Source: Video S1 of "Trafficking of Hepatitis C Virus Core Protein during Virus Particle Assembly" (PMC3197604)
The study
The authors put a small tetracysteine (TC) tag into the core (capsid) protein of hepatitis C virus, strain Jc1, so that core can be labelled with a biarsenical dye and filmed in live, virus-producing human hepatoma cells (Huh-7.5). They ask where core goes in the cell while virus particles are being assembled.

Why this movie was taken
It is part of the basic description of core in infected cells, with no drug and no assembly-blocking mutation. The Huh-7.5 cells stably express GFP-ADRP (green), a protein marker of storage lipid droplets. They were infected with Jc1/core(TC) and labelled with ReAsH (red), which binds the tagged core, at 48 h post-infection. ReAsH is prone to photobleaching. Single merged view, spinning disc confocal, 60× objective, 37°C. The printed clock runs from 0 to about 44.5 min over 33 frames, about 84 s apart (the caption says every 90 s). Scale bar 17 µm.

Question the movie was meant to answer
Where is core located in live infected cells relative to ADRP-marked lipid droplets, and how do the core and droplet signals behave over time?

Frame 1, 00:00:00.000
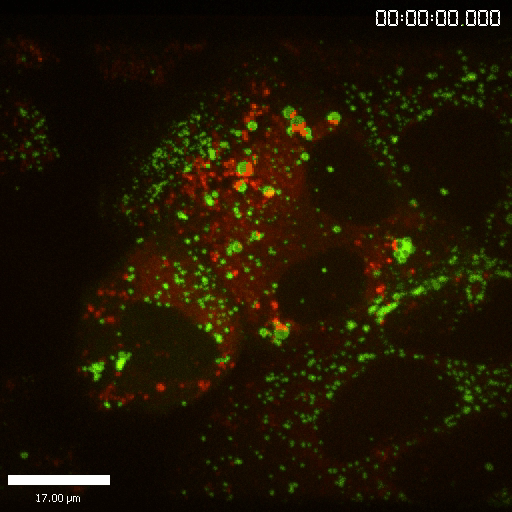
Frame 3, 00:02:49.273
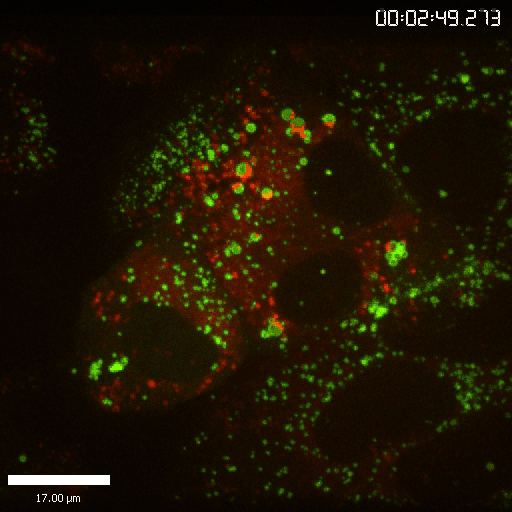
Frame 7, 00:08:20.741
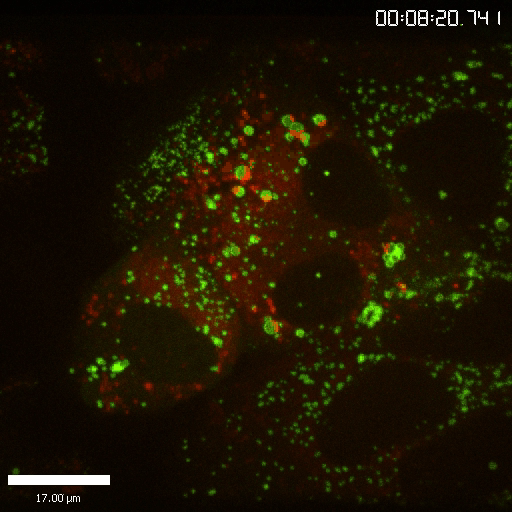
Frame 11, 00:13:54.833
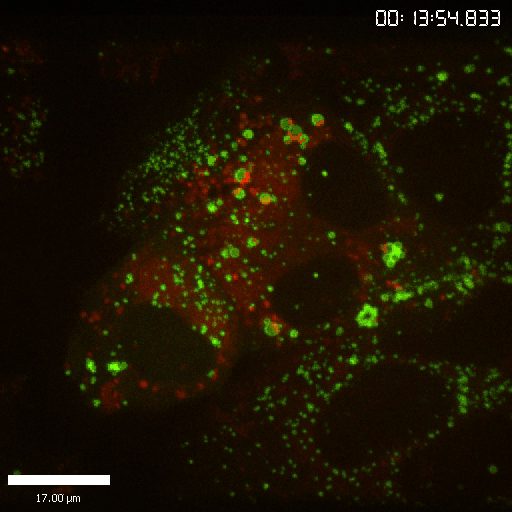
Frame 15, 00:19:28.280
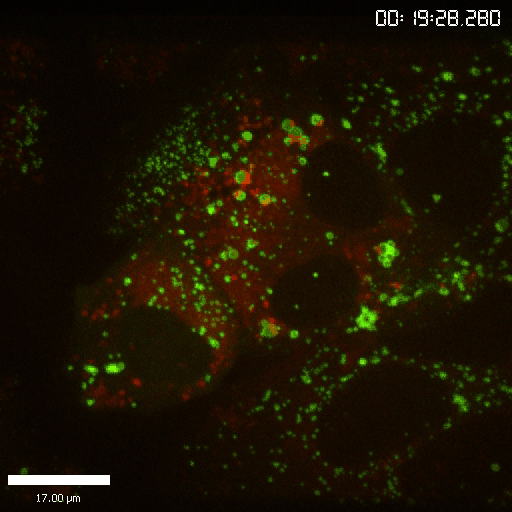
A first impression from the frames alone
Bright core fades while the core-rich haze next to the upper nucleus hardly fades. Frames: caps and puncta lose most of their brightness, quickly at first and then slowly, while the haze beside the upper nucleus stays nearly steady and becomes the main core signal late on. Knowledge: ReAsH bleaches easily, and much Jc1 core is at the ER. Inference: uniform bleaching would dim both pools by a similar fraction. The haze could be refreshed by new core or free dye, could exchange with dye from outside the plane, or could receive core leaving the caps. Free puncta fade along with the caps early, so transfer from droplets to ER is only one option. Non-specific dye binding is a weaker candidate because the haze is far dimmer in low-core neighbours.

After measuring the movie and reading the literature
Viral core spots fade; surrounding haze barely does
In one film of hepatitis C-infected cells, 98 of 111 bright red spots of viral core dimmed over 45 minutes, while 52 of 64 patches of the dim red haze kept at least 85% of their signal; why they differ is untested.

The tests that would settle the cause (fixed cells, untagged virus with ReAsH, other light doses, local bleaching) cannot be run on these files. What follows is one movie of one field.

Core was labelled with ReAsH, which bleaches. The first reader saw bright core fade while the haze beside the upper nucleus stayed steady, and this is in the pixels. Of 111 core spots, 98 lose more than 10%, 65 more than 30%, 22 more than half, and 8 brighten. Summed punctate red in the upper cell falls to a third, fast and then slow; in the lower-left cell it falls only to 0.54 and partly recovers. Cap pixels lose over half in 2 of 2 droplet groups, while the green droplet coat falls by a fifth to a quarter. Of 64 haze tiles in the core-rich cells, 52 keep at least 85% and 3 fall below 70%.

Codec freezing is absent, and 16 of 111 spots start above the haze and end below it, which a fixed display curve should not give. Focus softens in both core-rich regions and adds to the late loss, but the early fall in the upper cell precedes it.

What the haze is remains inference. All 4 nuclei measured, where little tagged core is expected, are as steady as the haze. That suggests, at about 0.4, a large component that is not ordinary tag-bound dye; nonspecific biarsenical staining is well known. Several results count against this. Neighbour cytoplasm with little core fades more than the haze: 8 of 18 tiles keep 85%, median 0.84. The haze is 2.6-2.9 times brighter than that cytoplasm. The paper's untagged and cycloheximide controls look dark. Genuine ER core that bleaches more slowly than densely packed dye (0.3) or is replenished (0.17) is therefore close behind. Movement from caps to ER has no support: haze does not rise and total red falls.

The other movies do not settle it. All use FlAsH; 5 of 7 nuclei in S5 and S6 are steady while puncta fade, 2 are not. S2 runs the other way.

The paper assigns the haze to ER and warns of photobleaching, but no figure of its six, and no passage read, compares the pools; Figs S2 and S3 were unavailable. The nearest papers opened report quick bleaching of ReAsH-core and bleaching kinetics as a way to separate probes. New here is only the measured contrast. It is a modest caution against reading this haze as ER core without bleaching controls.

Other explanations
1) The haze is genuine ER core-ReAsH, and dye packed in caps and puncta bleaches faster. About 0.3. For: haze is strongest in core-rich cells and fades less than neighbour cytoplasm; the brightest pixels fade most (partly selection). Against: 4 of 4 nuclei equally steady; dim lower-left spots (median peak 105-111) also fade fast. Density was never tested apart from identity.
2) Haze replenished by mobile labelled core, free dye or new core. About 0.17. For: diffuse tagged protein exchanges quickly elsewhere, aggregates do not. Against: spinning-disc light passes through the cell depth, so a hidden unbleached reserve should be small (established optics); BAL washes were used; new core at 2 h is described as small. No exchange test exists here.
3) Focus or thickness change as the main cause. About 0.08. For: green softening in both core-rich regions; lower-left red partly recovers late. Against: upper-cell red is at 0.66 by frame 5 with green sharpness still 0.97; caps lose far more than green on the same droplets in 2 of 2 groups.
4) Core moving from caps to ER. About 0.03. Against: haze does not rise and total red in the upper region falls to 0.71; puncta away from droplets fade too. Bleaching could hide a small transfer.
5) Codec or display artefact. About 0.02.

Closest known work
Nearest for virus and dye: PMC3252379 (passages opened): TC-core HCV with ReAsH; signal 'photobleached quickly', limiting movies to about 10 min. Left as new: the unequal fading of haze and spots.
Nearest for principle: PMC9373304 (passages opened): bleaching kinetics separate probes, or probe from autofluorescence, including two dyes in different compartments of a cell. Different: not a biarsenical dye or virus.
PMC3157907 (passages opened): ReAsH on a tagged malaria protein lost 85% in 20 s; nonspecific background needed stringent washing. No comparison of pools.
PMC3152574 (passages opened): tetracysteine alpha-synuclein, mobile diffuse pool versus mostly immobile aggregates by FRAP; local bleaching, other protein.
PMC3037950 (passages opened): high background with tetracysteine-tagged HIV.

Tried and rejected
Frozen codec blocks: none. Fixed display curve: unlikely, on 16 of 111 order-reversing spots. Focus as sole cause: unlikely from timing and 2 of 2 cap groups. Cap-to-ER transfer: no support. Withdrawn from my first draft: 'all diffuse signal is equally stable' (neighbour cytoplasm fades more), the second neighbour patch (mostly nucleus), and 'S5 and S6 nuclei are steady' (2 of 7 are not; boxes checked). The threshold excess in a check (0.04-0.26) exaggerates loss and is not used as a headline. The local-base estimate in a check (0.80-0.88) went against haze stability; it is contaminated by crowded puncta but is reported. In the 20-40 unit class, lower-left tiles also faded (median 0.82, n=8) and upper-cell tiles gave 0.89 (n=4). First tracking script failed.

